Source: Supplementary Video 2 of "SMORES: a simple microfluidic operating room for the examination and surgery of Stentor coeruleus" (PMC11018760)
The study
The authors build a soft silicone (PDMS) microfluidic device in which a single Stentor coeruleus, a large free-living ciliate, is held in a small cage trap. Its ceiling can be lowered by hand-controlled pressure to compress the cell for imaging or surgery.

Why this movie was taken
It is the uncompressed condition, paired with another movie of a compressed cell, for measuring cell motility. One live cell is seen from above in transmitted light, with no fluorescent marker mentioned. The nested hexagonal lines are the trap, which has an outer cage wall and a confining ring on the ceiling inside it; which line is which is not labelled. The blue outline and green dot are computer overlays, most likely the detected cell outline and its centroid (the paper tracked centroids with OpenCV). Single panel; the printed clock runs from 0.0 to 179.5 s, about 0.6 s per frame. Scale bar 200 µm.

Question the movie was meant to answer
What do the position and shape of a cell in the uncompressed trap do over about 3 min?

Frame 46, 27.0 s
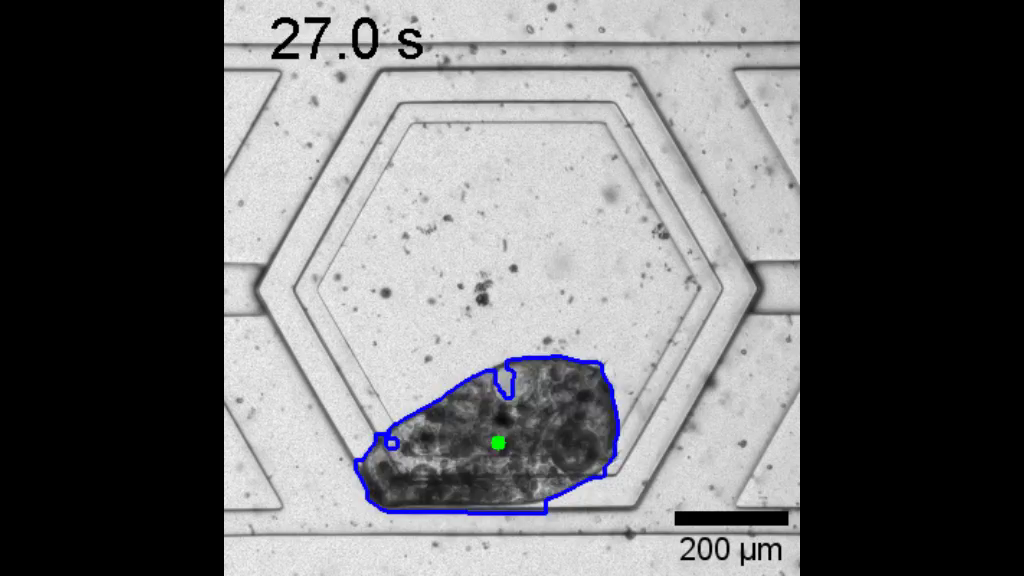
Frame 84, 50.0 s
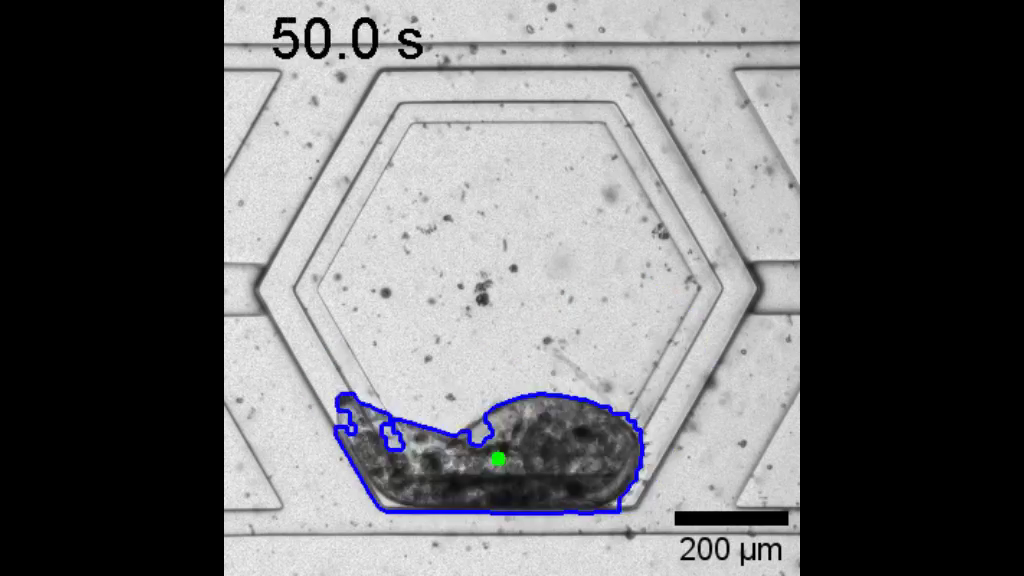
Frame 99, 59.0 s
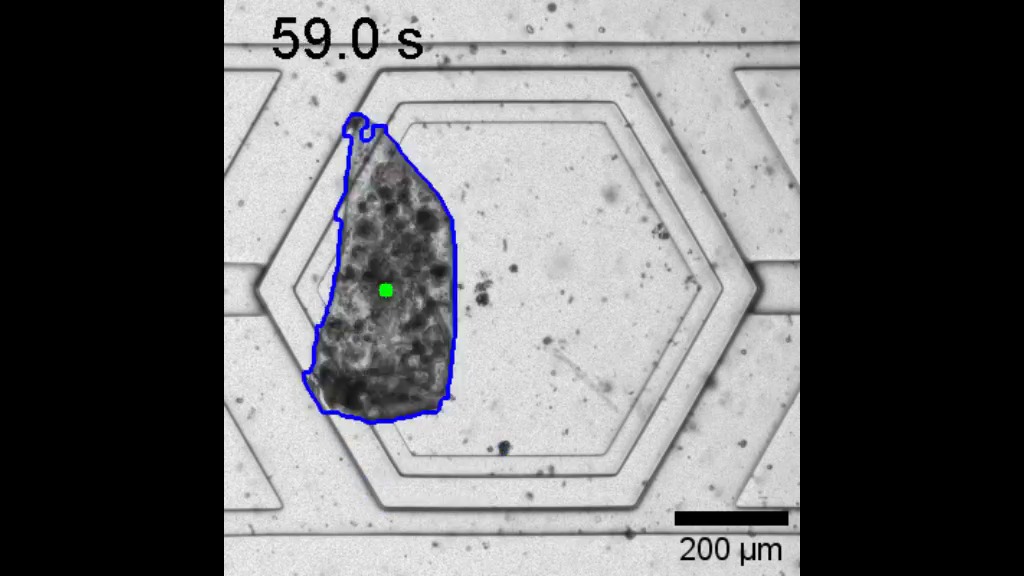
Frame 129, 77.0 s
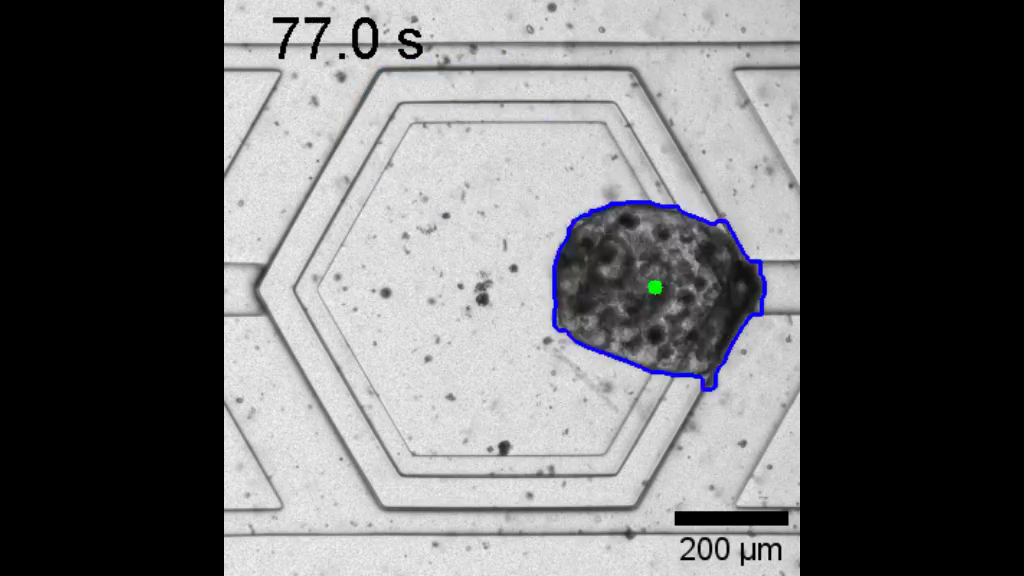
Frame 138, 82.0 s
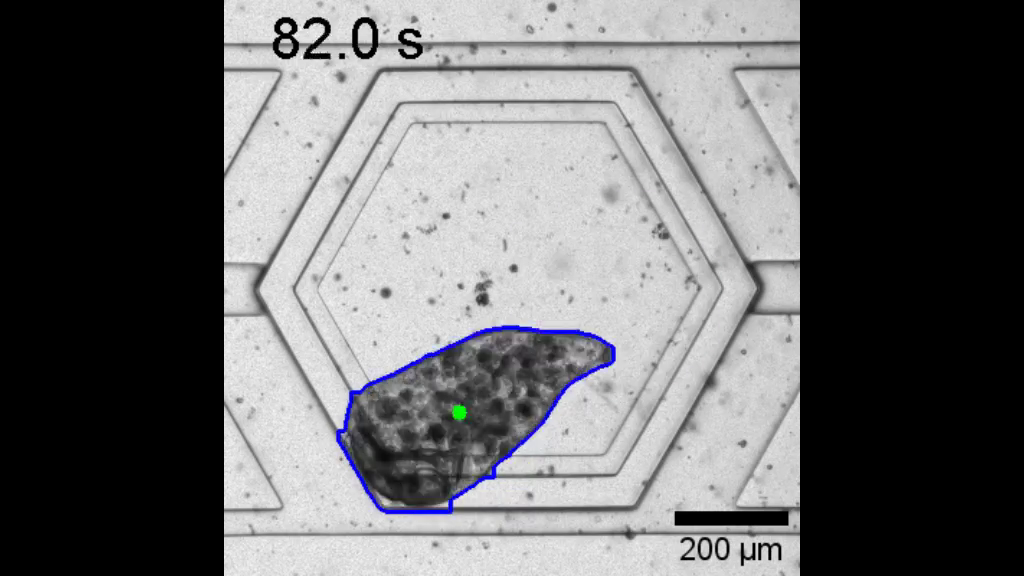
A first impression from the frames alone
The long forward wall-following legs all circle the cage in the same sense, with the same body side toward the wall. Seen: the long forward legs at about 27-38.5, 102-109, 112-121, 132-140, 147-154 and 171.5-179.5 s all run counterclockwise as displayed. In several (30.5, 109, 117.5, 152.5, 177.5 s) the dark oral strip lies on the wall side and the pale compartment on the inward side. The forward legs in the other sense (about 0-3.5, 17.5-21 and 42-44.5 s) are short and early. Established: Stentor is a chiral cell, with an asymmetric oral spiral and a contractile vacuole on one side. Inference: that asymmetry may steer the cell so one flank stays on the wall, making one circling direction stable and the other short-lived. A cage or flow asymmetry, or chance in one cell, could also explain it.

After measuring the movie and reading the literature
Trapped Stentor circles longer one way
In one Stentor cell loose in a hexagonal trap, 7 of 11 measured forward runs along the wall were counterclockwise, and these lasted longer, but the cell also ran clockwise repeatedly in the first half, and the dark strip thought to mark one body side lies against the wall in both directions.

What is missing comes first: whether a chiral body steers this cell needs many cells, a marked body side and a turned-over or circular cage. None is available, so the cause is untested.

Stentor coeruleus is a swimming, trumpet-shaped ciliate with a chiral body (established knowledge). The first reader saw its long oral-end-first wall runs all go counterclockwise with one body side on the wall.

I tracked the centroid and marked the tail by eye to separate forward from backward swimming. In this one cell, 7 of 11 forward wall legs of at least 0.8 rad run counterclockwise, including the five longest. Forward wall time is 63 s counterclockwise against 20 s clockwise. Four measured legs run clockwise, and two more were seen by eye; those at 61-65 and 78.6-81 s were missed by the reader and are faster than any counterclockwise leg. In the first 90 s forward time is equal (17.4 and 16.2 s) and clockwise covers more angle. Seven against four is no bias (p=0.55). Durations differ (p=0.017), but the seven legs share four orientation episodes. The cell as a whole goes net clockwise by 1.75 turns.

The body-side claim is not supported. The dark outer strip and inward pale compartment also appear in clockwise legs (frames 1 and 6), and gutter brightness is 0.22 and 0.25 in the two senses. The strip lies between the confining ring and cage wall described by the paper. Position in this gutter explains it only in part: the tail squeezed there at 159-163 s is dark, but on average the tail half is no darker in the gutter than inside (0.42 against 0.41), unlike the head half.

A handed effect is not excluded. Head-counterclockwise dwell is longer in both halves. Reversals from head-clockwise left the wall in 5 of 7 cases against 1 of 9. My first count of 5 of 6 (Fisher p=0.011) omitted one qualifying event; the hand-corrected p is about 0.035, the threshold is post hoc, and the rank test gave 0.14. Video 1's compressed cell drifts counterclockwise, but the coloured compressed track in Fig. 3d goes clockwise.

The paper plots this track without discussing sense; the drawing of Fig. S2 was not viewed. Stentor wall preference is published (PMC9663998), and single trapped algae circle with a preferred sense (PMC9683786). This is a real but weak asymmetry in one cell, about as well explained by persistence as by anything handed.

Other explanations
1) Chiral steering by the ciliate body (about 30%). For: longer head-CCW dwell in both halves; mostly CW backward runs; 5 of 7 reversals from head-CW left the wall (centroid under 115 px) against 1 of 9 from head-CCW. A check gave 5 of 6 and Fisher p=0.011 because I left out one reversal (frames 40-46) that meets the stated rule; with it I calculate p about 0.035 by hand. Against: threshold chosen after seeing the data, rank test p=0.14 even before that correction, equal early forward time, clockwise compressed track in Fig. 3d, image handedness unstated, cell may roll. 2) Cage or flow asymmetry (about 12%). For: CCW legs often use the lower walls. Against: the same walls are travelled backward in the other sense, so a steady flow is not carrying it. Cage rotation untested. 3) Change of state with time (about 8%). For: forward bias almost only after 90 s; tail enters the gutter at 157-163 s. Against: dwell bias is already present earlier; not tested otherwise. 4) Tracking or splice artefact: unlikely; debris is fixed and movement continuous in the frames viewed.

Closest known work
Nearest opened: PMC9683786 (passages): single algae in small traps circle the boundary with a predominant sense (CCW in red light, CW in white), modelled by a small swimming offset angle. Same kind of effect, many cells, different organism. PMC9663998 (passages): Stentor coeruleus in quasi-2D chambers stays along the wall; its trumpet state rotates with 1.4 mm path diameter. Same organism; handedness not found in the passages read; much larger chamber. Abstracts only: PMC4541324 and PMC4052044, confined Paramecium; PMC8531007, right-handed helical swimming in Tetrahymena. Left as new: at most a longer CCW-facing dwell in one ciliate. PMC11018760 is the source.

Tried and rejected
Net circulation: clockwise, because backward runs dominate. Leg count: 7 against 4, not significant. Dark strip as body-side marker: same in both senses. Gutter as sole cause of darkness: not supported, since the tail half is on average equally bright in gutter and inside. Reversal test: post hoc, one qualifying event first omitted, rank test p=0.14; a lead only. Scale-bar measurement failed, so speeds are in px/frame. Pale compartment as left-right marker: not measured.

